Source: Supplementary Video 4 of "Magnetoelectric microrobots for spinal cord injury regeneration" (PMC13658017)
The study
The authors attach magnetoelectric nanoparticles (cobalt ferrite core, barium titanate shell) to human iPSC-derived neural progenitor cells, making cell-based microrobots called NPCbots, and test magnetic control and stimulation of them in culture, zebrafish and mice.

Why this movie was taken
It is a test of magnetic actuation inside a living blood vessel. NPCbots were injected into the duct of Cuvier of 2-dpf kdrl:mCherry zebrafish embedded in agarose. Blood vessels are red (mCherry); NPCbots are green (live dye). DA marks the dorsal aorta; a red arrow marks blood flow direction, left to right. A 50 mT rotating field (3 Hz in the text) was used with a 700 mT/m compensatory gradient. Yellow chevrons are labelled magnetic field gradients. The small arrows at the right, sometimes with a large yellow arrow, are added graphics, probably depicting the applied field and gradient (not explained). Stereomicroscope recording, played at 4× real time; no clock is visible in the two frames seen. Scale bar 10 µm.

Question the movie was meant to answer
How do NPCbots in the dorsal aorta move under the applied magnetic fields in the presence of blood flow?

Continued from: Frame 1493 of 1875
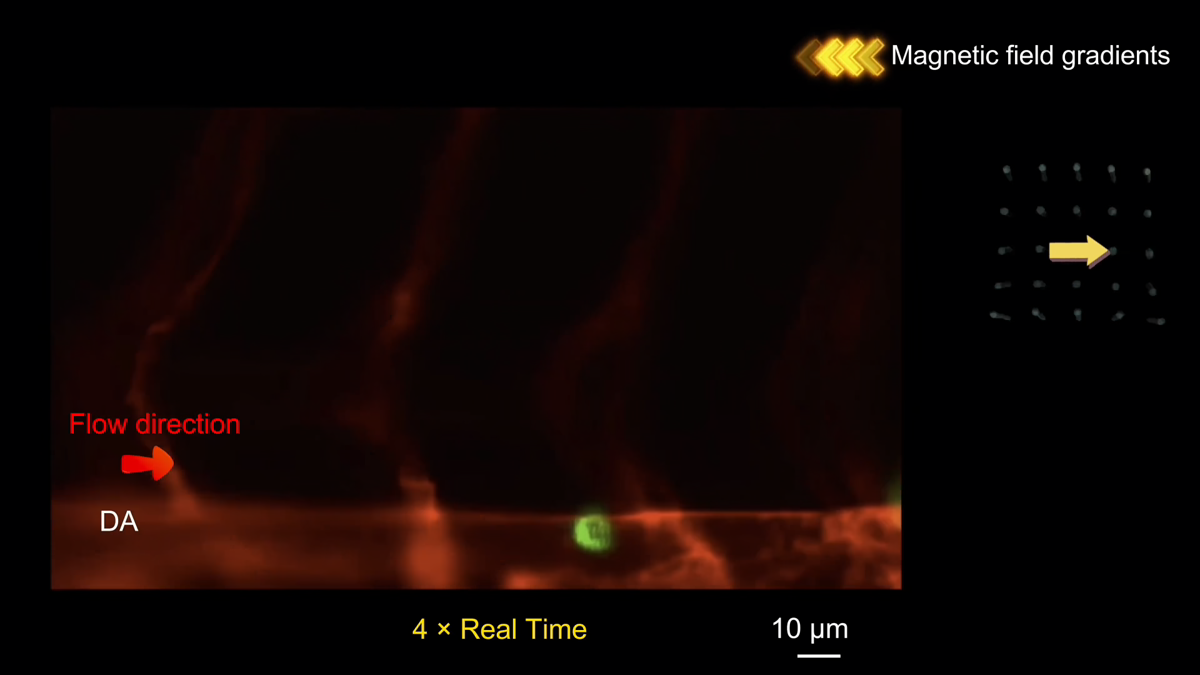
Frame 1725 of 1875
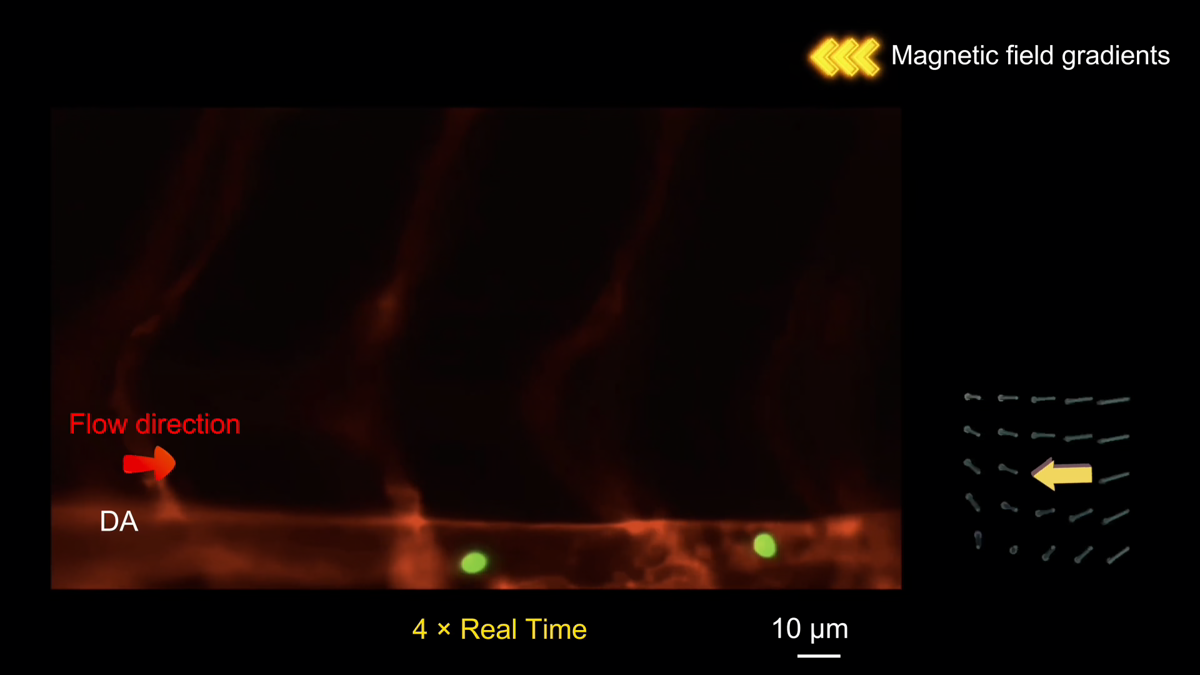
Two NPCbots now travel upstream against the marked flow after the fifth flip of the large arrow under unchanged chevrons, but they do not turn together. A second cell comes into view from the tailward end, near an intersegmental root, and creeps upstream along the aortic roof from the start. The first cell meanwhile drifts about 5 µm farther tailward relative to the endothelium and sinks toward the floor, for roughly 15 s of real time on the same playback assumption. The arrow alone therefore does not set each cell's direction at once; weaker loading, poor traction or local flow could delay the first.

Both then surge together at up to 2 µm/s or so, one near the floor and the other higher. By the end the first cell is about 20 µm and the second about 26 µm upstream of where this interval began for them. The simultaneous surge suggests a shared change in drive or flow.

Rounded bodies faintly bright in the mCherry channel now fill the lumen around the second cell and also seem to shift upstream, so the blood itself may not be moving tailward here. They change too fast to track well. The first cell is compact again, near sharply focused walls.

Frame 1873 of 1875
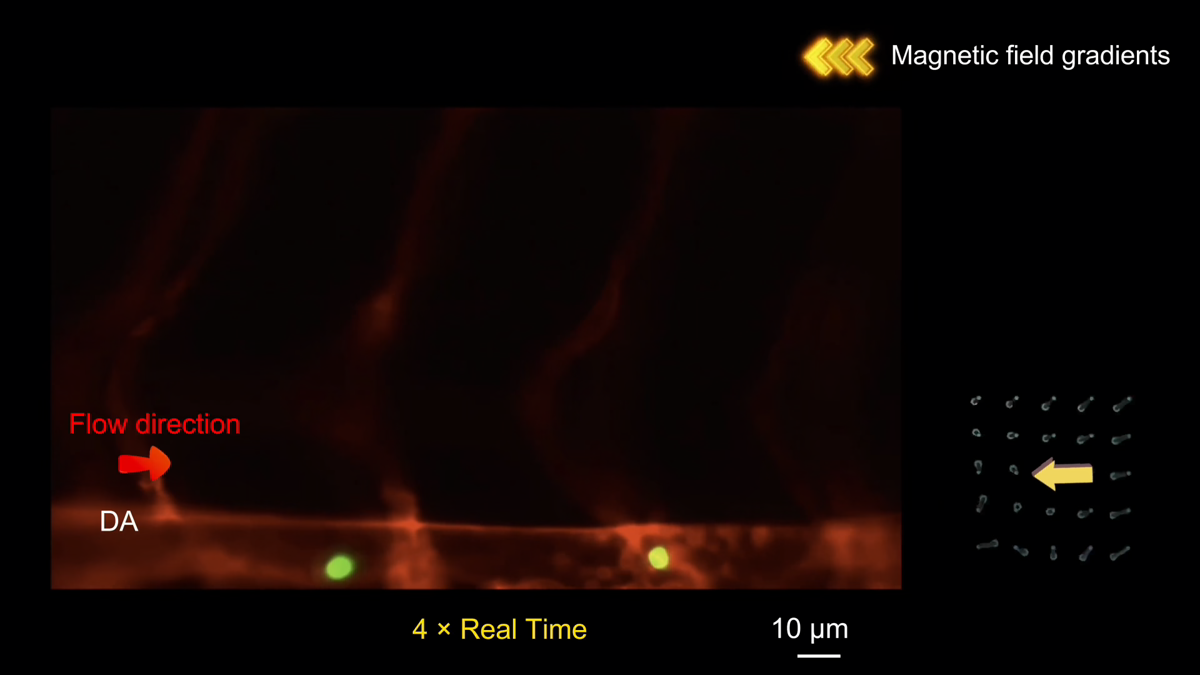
Both NPCbots keep moving upstream against the marked flow, with no further flip of the large arrow, and they are not the only things doing so. Rounded bodies a few micrometres wide, faintly bright in the mCherry channel and without live dye, drift upstream through the lumen at about 0.7 µm/s on the same playback assumption, some crossing the oblique branch, while the vessel walls stay nearly still. They could be blood cells or shed endothelial debris. Unless they carry nanoparticles too, blood in this stretch is stagnant or moving slowly backwards, so part of the NPCbots' upstream travel may be carriage.

Relative to endothelium the leading cell gains about 30 µm and the second about 24 µm, so their separation widens by 6-7 µm. Both outpace the bodies for most of the run, as an added magnetic drive would allow. Both slow toward the end, to roughly 1 and 0.6 µm/s, the second then no faster than the bodies around it.

The leading cell passes the intersegmental root without entering, rising about 3 µm there and then sinking toward the floor, as on earlier upstream runs. Vessel shape or branch flow probably guides it. The second cell stays compact at the oblique branch, where the walls are now in focus.

Without a field-off comparison or resolved spin, rolling and normal flow strength remain unproven.

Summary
The dorsal aorta normally carries blood tailward, so a suspended NPCbot should be swept along. Its cobalt ferrite cores let a rotating field turn the cell and a gradient pull it; turning can become travel through traction on endothelium. No clock is shown, so times are frame numbers.

One NPCbot appeared stationary at frames 33-73, probably during a labelling pause, then moved tailward through frame 317, unevenly, with two short pauses and one 8 µm upstream step. It partly left the recorded stretch, was moving upstream by 357 and continued past 589. It was heading tailward again by 821, upstream by 1001 and through 1237, then tailward from just before 1289 to 1493. After the next arrow flip, near 1513-1521, it drifted slightly tailward until about 1629 before moving upstream, while a second NPCbot moved upstream throughout; both continued to 1873. The gradient chevrons stayed upstream. Typical paces were 1-5 µm/s, assuming 25-30 frames/s playback and a correct scale bar. No NPCbot entered an intersegmental vessel.

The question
Partly answered. Under the applied fields, NPCbots move slowly along the aorta in both directions, including sustained travel against the marked flow (frames 357-589, 1001-1237 and 1629-1873). Four reversals came close to a flip of the large arrow, one of them apparently beginning one image before it; the fifth came about 110 frames late in the first cell. Gradient pull or passive tailward drift alone is therefore unlikely. The authors' saline movie, without flow, also shows NPCbots following a drawn field arrow and reversing with it.

Reversed rotation with wall traction is the best explanation, but the arrow is unexplained here and images refresh too rarely to resolve 3 Hz spin. Flow strength and the gradient's compensating role are not established without a field-off period. Tailward runs could partly be drift, and in the last upstream run the lumen contents also moved upstream.

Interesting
First, flow here is probably abnormally weak. Tailward and upstream paces are similar and hundreds of times below the peak of about 2.5 mm/s reported for untreated 2-dpf aorta (PMC1955438). By the end, rounded bodies without live dye drift upstream with the NPCbots at about 0.7 µm/s. A slowed heart, obstruction or slow backflow could cause this, or the bodies may themselves be magnetic. Confidence is moderate for weak flow, low for its cause. Imaging gata1-labelled blood cells at high speed, field on and off, would test this.

Second, the first cell repeatedly rises 3-4 µm at an intersegmental root. Branch flow, wall shape or endothelial contact could guide it. Confidence is moderate for the pattern, low for its cause. Its broad, hollow appearance elsewhere is probably poor focus along a tilted aorta, with the dye image trailing the vessel image by one refresh, and does not show rotation. Fast, simultaneous two-channel volumetric imaging with flow mapping would help.

Third, the two NPCbots turn at different times, then surge and later slow together while their separation changes. A shared drive or flow probably acts alongside cell-specific loading or contact. Confidence is low with two cells. Tracking many cells, measuring nanoparticle load and including unloaded NPCs would test this.

